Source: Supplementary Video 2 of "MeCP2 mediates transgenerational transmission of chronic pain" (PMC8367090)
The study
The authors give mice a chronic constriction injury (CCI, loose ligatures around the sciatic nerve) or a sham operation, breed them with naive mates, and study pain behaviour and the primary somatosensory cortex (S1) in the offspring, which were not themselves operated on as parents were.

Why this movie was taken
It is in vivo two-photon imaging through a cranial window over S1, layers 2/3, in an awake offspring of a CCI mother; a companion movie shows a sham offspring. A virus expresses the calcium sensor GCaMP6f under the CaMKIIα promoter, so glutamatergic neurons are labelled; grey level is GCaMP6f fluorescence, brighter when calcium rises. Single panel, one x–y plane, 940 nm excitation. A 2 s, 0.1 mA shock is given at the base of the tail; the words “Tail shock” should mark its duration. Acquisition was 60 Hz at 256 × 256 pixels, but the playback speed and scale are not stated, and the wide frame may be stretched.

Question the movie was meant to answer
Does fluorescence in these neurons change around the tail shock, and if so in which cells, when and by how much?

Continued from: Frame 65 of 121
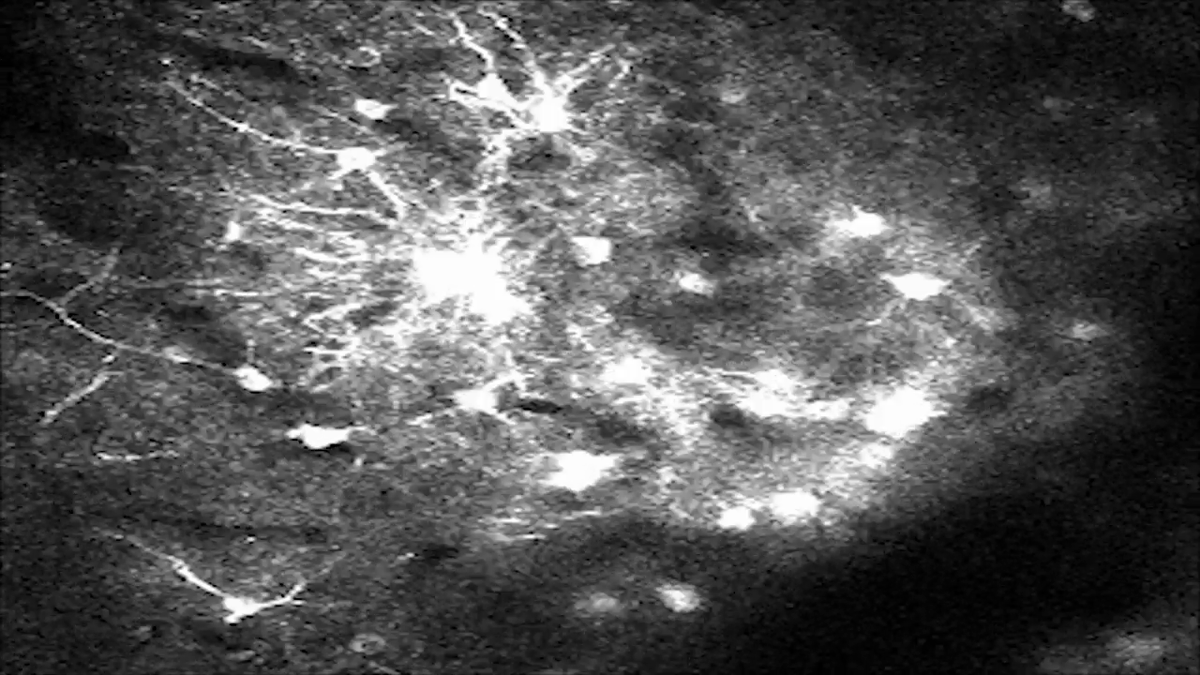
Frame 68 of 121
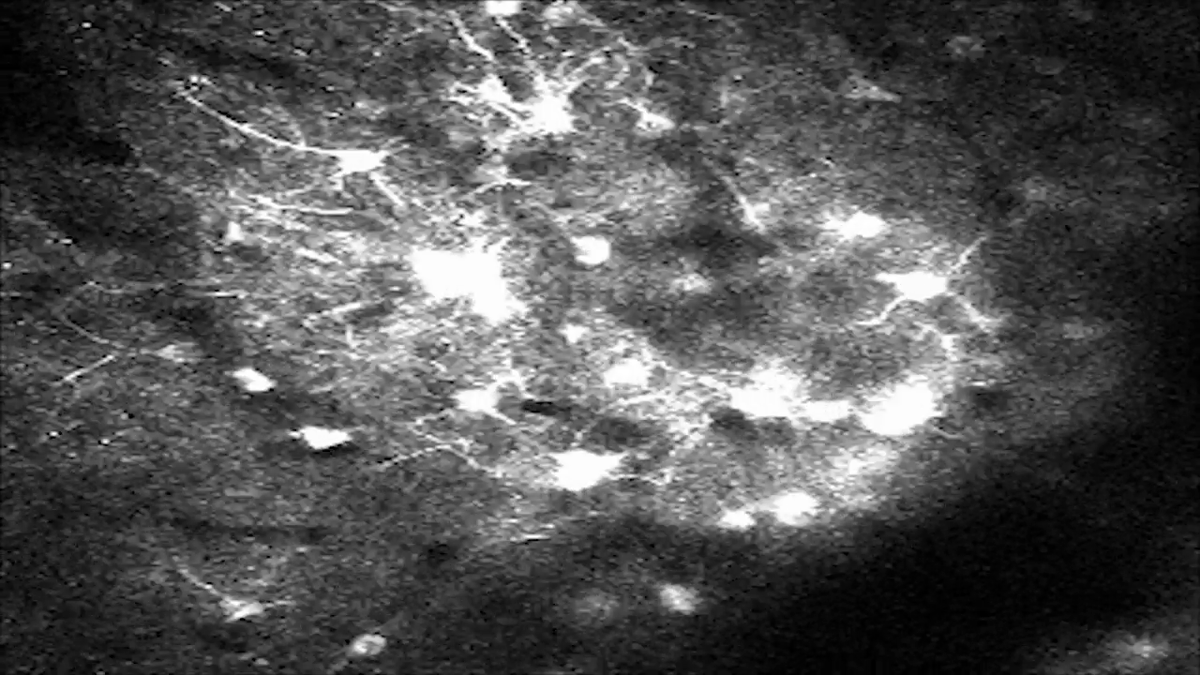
The excitatory network remains strongly active, but the cells' bright dendrites are being redistributed more than their cell bodies. The hub loses most of its radiating branches while its core stays saturated. The long dendrite toward the edge opposite the far margin breaks into faint pieces, though the nearby cell body stays bright, and the lower-left neuron dims along with its dendrites. Faster calcium clearance from thin processes could explain these losses.

Waning activity cannot be the whole story, because a far-margin neuron simultaneously shows clear dendrites on several sides, a small cell with a process appears beside the upper-rim neurons, and a ring-like cell near the lower-left neuron brightens in place. These may be firing more strongly, but a small plane shift would also trade one set of thin branches for another. The vessels beside the hub and the cell below it keep their places, so any shift is probably slight. Cell bodies that persist across it, still bright, remain the better evidence for prolonged activity after the shock.

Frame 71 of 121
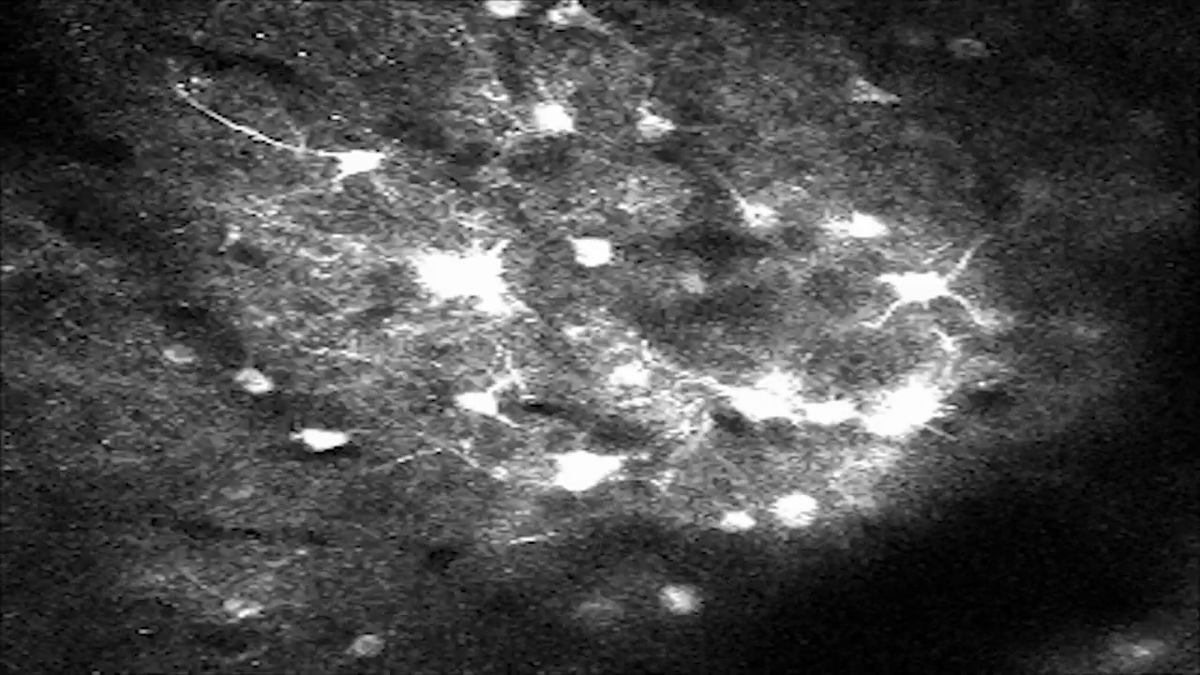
The excitatory network may be starting a broader recovery. Fine dendrites and neuropil dim across much of the patch around the hub, and mean fluorescence drops by about a tenth, while many cell bodies stay bright. The upper-rim neuron loses its bushy dendrites and becomes a compact body, and the bright body beside it fades into the neuropil. The neuron between the rim and the hub keeps one long dendrite but loses most of its others. One cell near the patch edge changes from solid to ring-like, and the ring-like cell in the lower-left tissue fades, both as expected if firing slows and calcium is cleared.

Altered dark profiles, including a blurrier vessel below the hub, mean another slight plane shift may contribute. The decline is uneven: the far-margin neuron keeps its dendrites, and the saturated chain of cells nearby stays bright. Those cells may still be firing, although slow GCaMP6f decay and saturation could hide an early fall.

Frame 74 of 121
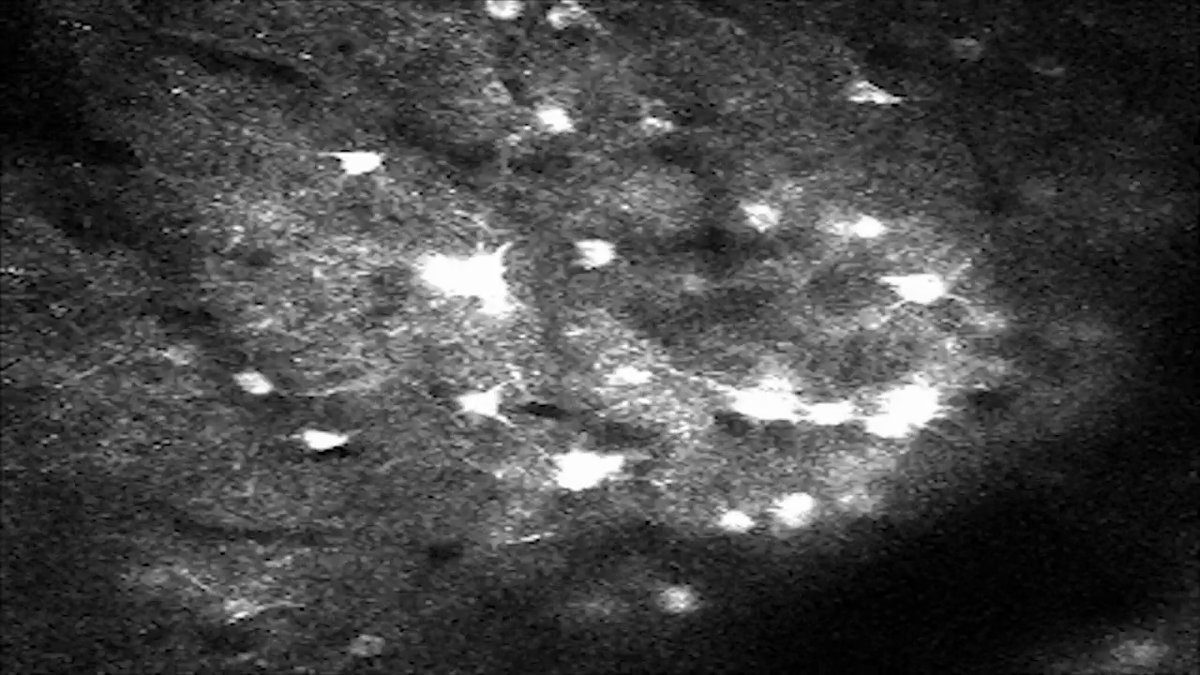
The network's recovery appears to be spreading: calcium is falling in dendrites and now at the edges of several cell bodies. The neuron between the rim and the hub loses its long dendrite, and the far-margin neuron, spared until now, keeps only stubs of its branches. The central neuron and two upper-rim cells shrink or dim in place, while much of the fine neuropil texture fades. If firing has slowed, pumps and exchangers would empty thin processes first and let cell bodies lag.

The plane has probably shifted slightly too: a dark vessel stands out where the long dendrite ran, the vessel below the hub sharpens again, and a triangular cell beyond the rim brightens against the trend. Yet the bushy dendrites lost earlier do not return with that sharper vessel, which modestly favours calcium clearance over refocusing alone. The hub and the chain of cells stay saturated, so their activity remains high or their decline is hidden.

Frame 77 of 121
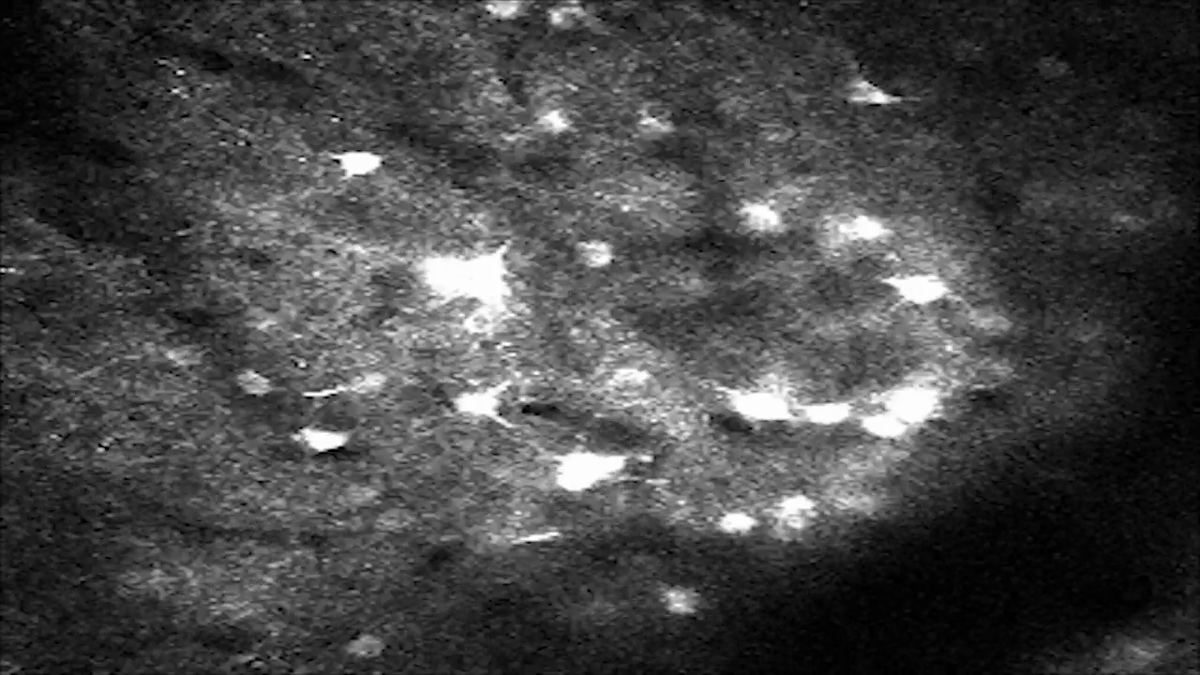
The network's recovery now reaches the chain of saturated cells near the far margin. The merged glow breaks into separate cell bodies with darker tissue between them, so at least four neurons probably make up the chain. Its calcium is therefore probably falling, a decline that saturation had hidden. The far-margin neuron loses its remaining dendrite stubs while its body stays bright. The central neuron, two upper-rim cells and a cell beyond the chain also dim in place, as expected if firing has slowed and calcium is being cleared. The field's mean fluorescence nevertheless stays level, so this fall is confined to particular cells for now.

A small plane shift may still contribute. A small ring appears under the hub, a thin process lights near the patch edge opposite the far margin, and another sharpens below the hub, while the lower-left neuron's branches vanish. The vessel below the hub hardly moves, so refocusing alone is a weaker explanation for so many dimming cells. The hub's core remains saturated, so recovery is uneven or still concealed there.

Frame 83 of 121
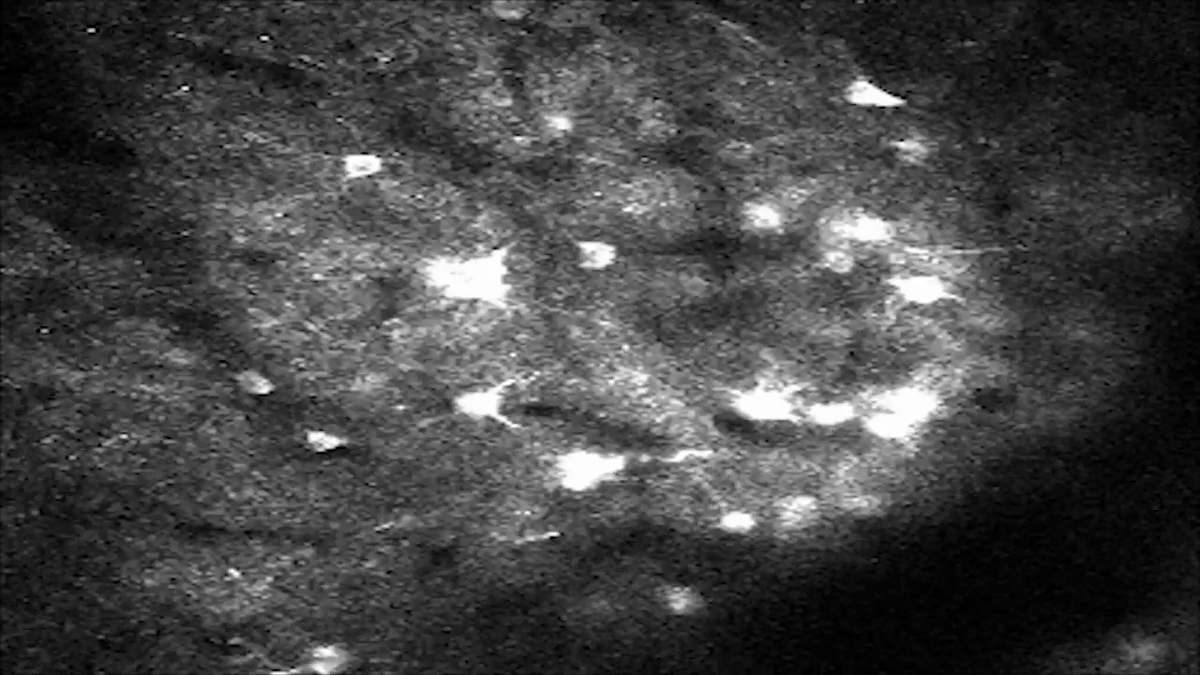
The network's recovery is interrupted: calcium probably rises again in some neurons near the far margin while others keep falling. The decline continues at first, as an upper-rim cell fades and the chain's cells stay separate. Then the two cells at the chain's outer end brighten and merge again, the far-margin neuron regrows short dendrite stubs in signal, and the smaller neuron between it and the hub brightens in place. Meanwhile, two neurons on the opposite side of the patch lose signal, one turning from solid to ring-like, as clearance would produce. Renewed bursts in a subset of cells, driven by lingering arousal or recurrent input, would explain this split.

A plane shift contributes: in the same step a small ring, another cell and a thin straight process appear around the far-margin neuron, and a cell with processes appears in the lower-left tissue. The vessel beside the chain changes little, favouring some real calcium rise there. The previous frame's broad recovery was therefore not a steady decline.

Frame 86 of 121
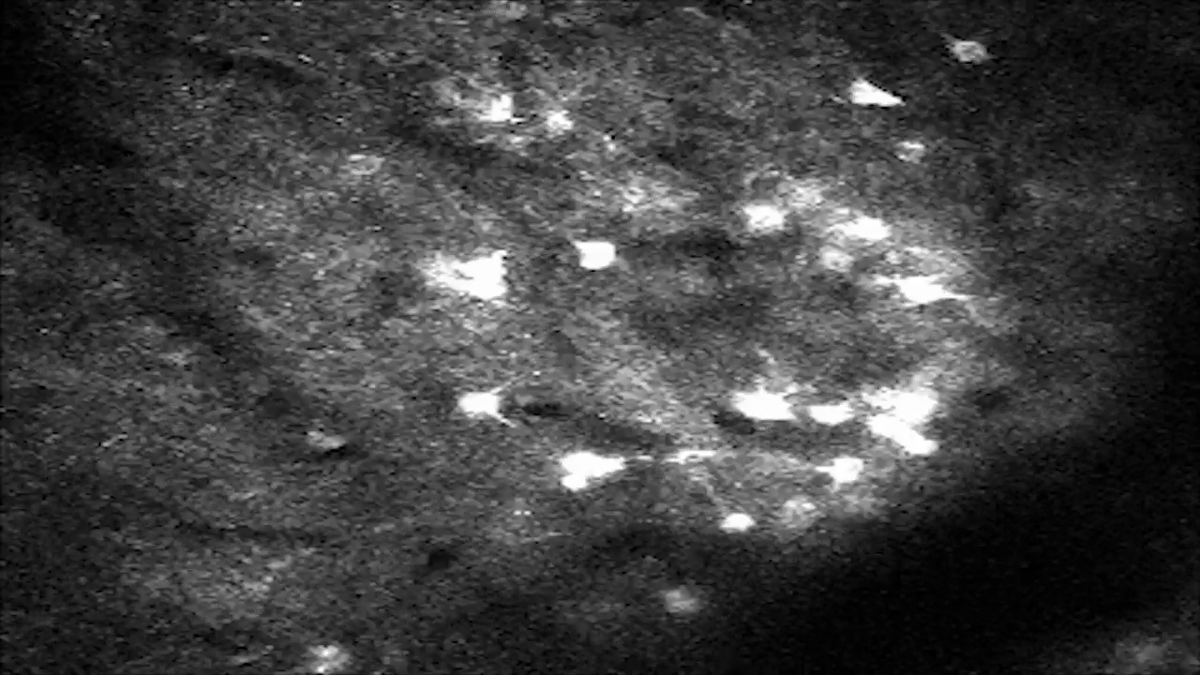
The excitatory network keeps splitting: neurons on the hub's side of the patch recover while some toward the far margin stay active or are newly recruited. The hub shrinks and a darker gap opens inside it, the first clear sign that its calcium may be falling as saturation lifts. The ring-like cell above it, already dimming, fades almost into the neuropil, the cell below it loses much of its dendritic signal, and two cells toward the lower left fade or vanish, all consistent with calcium clearance.

Against this trend, the small neuron beside the hub turns from ring-like to solid, the far-margin neuron shows longer dendrites, and a cell appears below the chain. Renewed spiking could explain these. The plane may have shifted too, because an upper-rim cell with processes and a distant ring appear as a straight process disappears. The vessels beside the chain and below the hub hold their places, so any shift is slight, and the fading that continues in the same cells better supports uneven recovery.

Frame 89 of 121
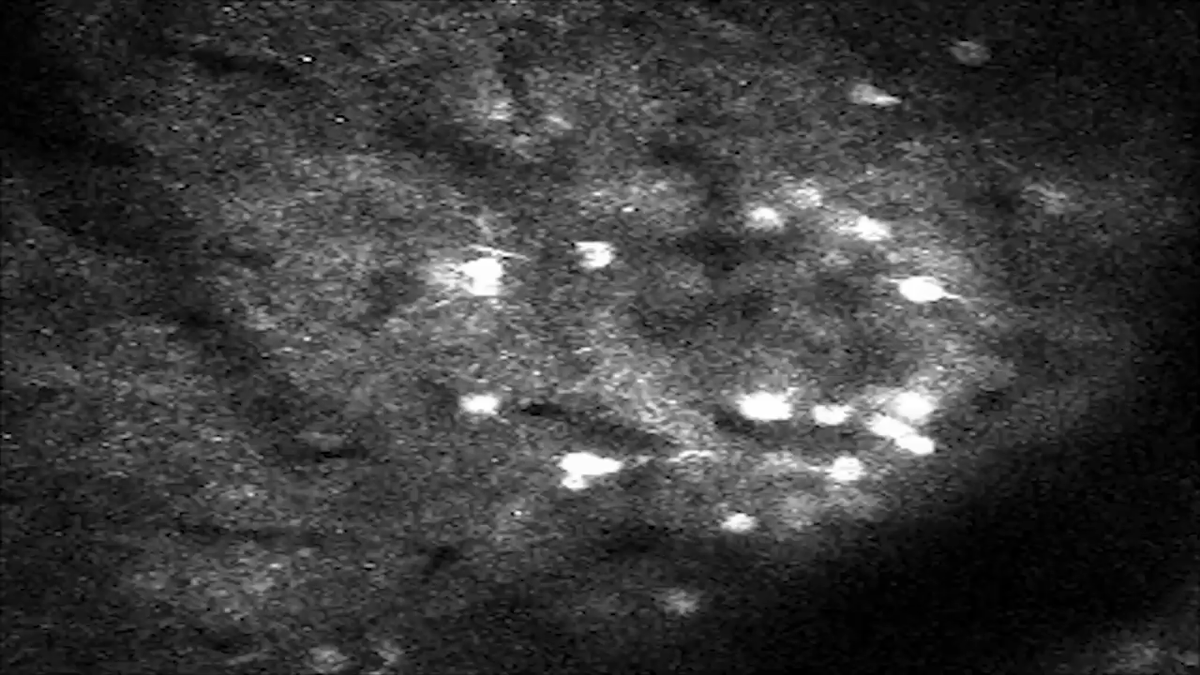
The network's recovery becomes more general, with calcium probably falling on both sides of the patch instead of splitting between them. The chain's merged outer cells separate again, and several other bodies shrink to compact spots without dendrites. The triangular cell beyond the rim, the distant ring and the upper-rim cells that had recently appeared all dim in place, and two small cells fade almost into the neuropil. If the renewed bursts have ended, clearance would empty dendrites first and then lower the cell-body signal like this.

Refocusing may contribute: dark vessel profiles emerge above the patch and toward the lower left, while one neuron gains thin, straight processes as its bushy ones diminish. Even so, many bodies keep their positions while dimming, so falling calcium is plausible, though slight defocus could mimic it. Several chain cells remain saturated and mean fluorescence is still about a sixth above its pre-shock level. The earlier rebound now looks short-lived, at least in the chain.

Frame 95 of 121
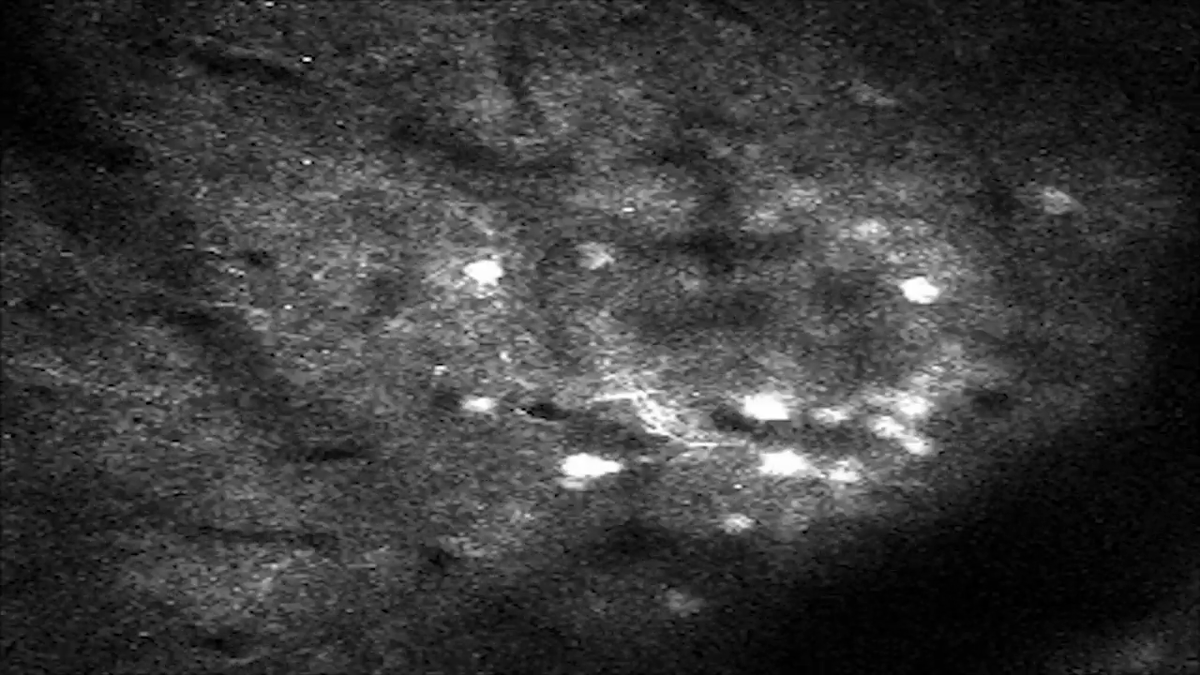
The network's recovery deepens, while one neuron and a bundle of dendrites near the chain go against it. The small upper cells and the one at the centre of the patch fade in place over two successive steps, almost into the neuropil. The far-margin neuron and the one with thin, straight processes lose those processes first and then keep shrinking to compact bodies. This order fits slowing spikes followed by calcium clearance. The chain's outer cells also dim, supporting the idea that their rebound was brief.

Meanwhile a neuron across the vessel from the chain appears abruptly and stays bright, and a tangle of dendrites nearby brightens, then gains a straight process pointing toward it. They may belong to one newly firing cell, though their connection is not visible. Refocusing remains a strong alternative: the distant ring vanishes, another far cell strengthens and dark vessel profiles sharpen. Some of the dimming may be defocus too, but so many cells fading in place favours falling calcium.

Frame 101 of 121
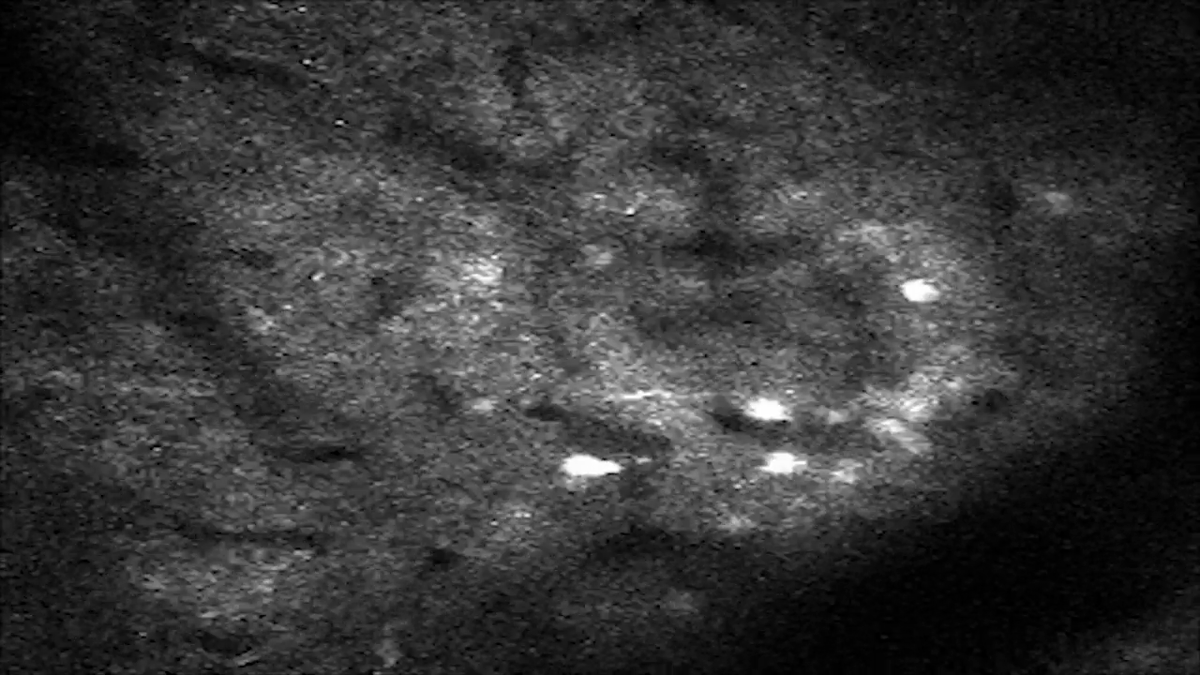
The network's recovery is nearing completion: only about four excitatory neurons remain strikingly bright, and the outer chain cells are dissolving into a patchy glow. The compact neuron on the opposite side of the patch drops out of saturation, then sinks toward the neuropil. Smaller cells at the centre, below the chain and beyond the patch also dim in place in two steps. With firing slowed, extrusion and uptake of calcium would let GCaMP6f fall this way.

The dendritic tangle near the chain blurs into a soft glow and then fades. The straight process already emerging from it briefly lengthens and reaches toward a bright chain-side cell, possibly its own dendrite, then weakens. Clearance would explain the fading, but not the lengthening: a dark vessel profile extends beside it and fine fibres light elsewhere, so a slight plane shift may have brought more of it into view.

The persistent cells, including the far-margin neuron, may still be firing or may hold more sensor; saturation could conceal their decline. Their steady positions argue against a large displacement.

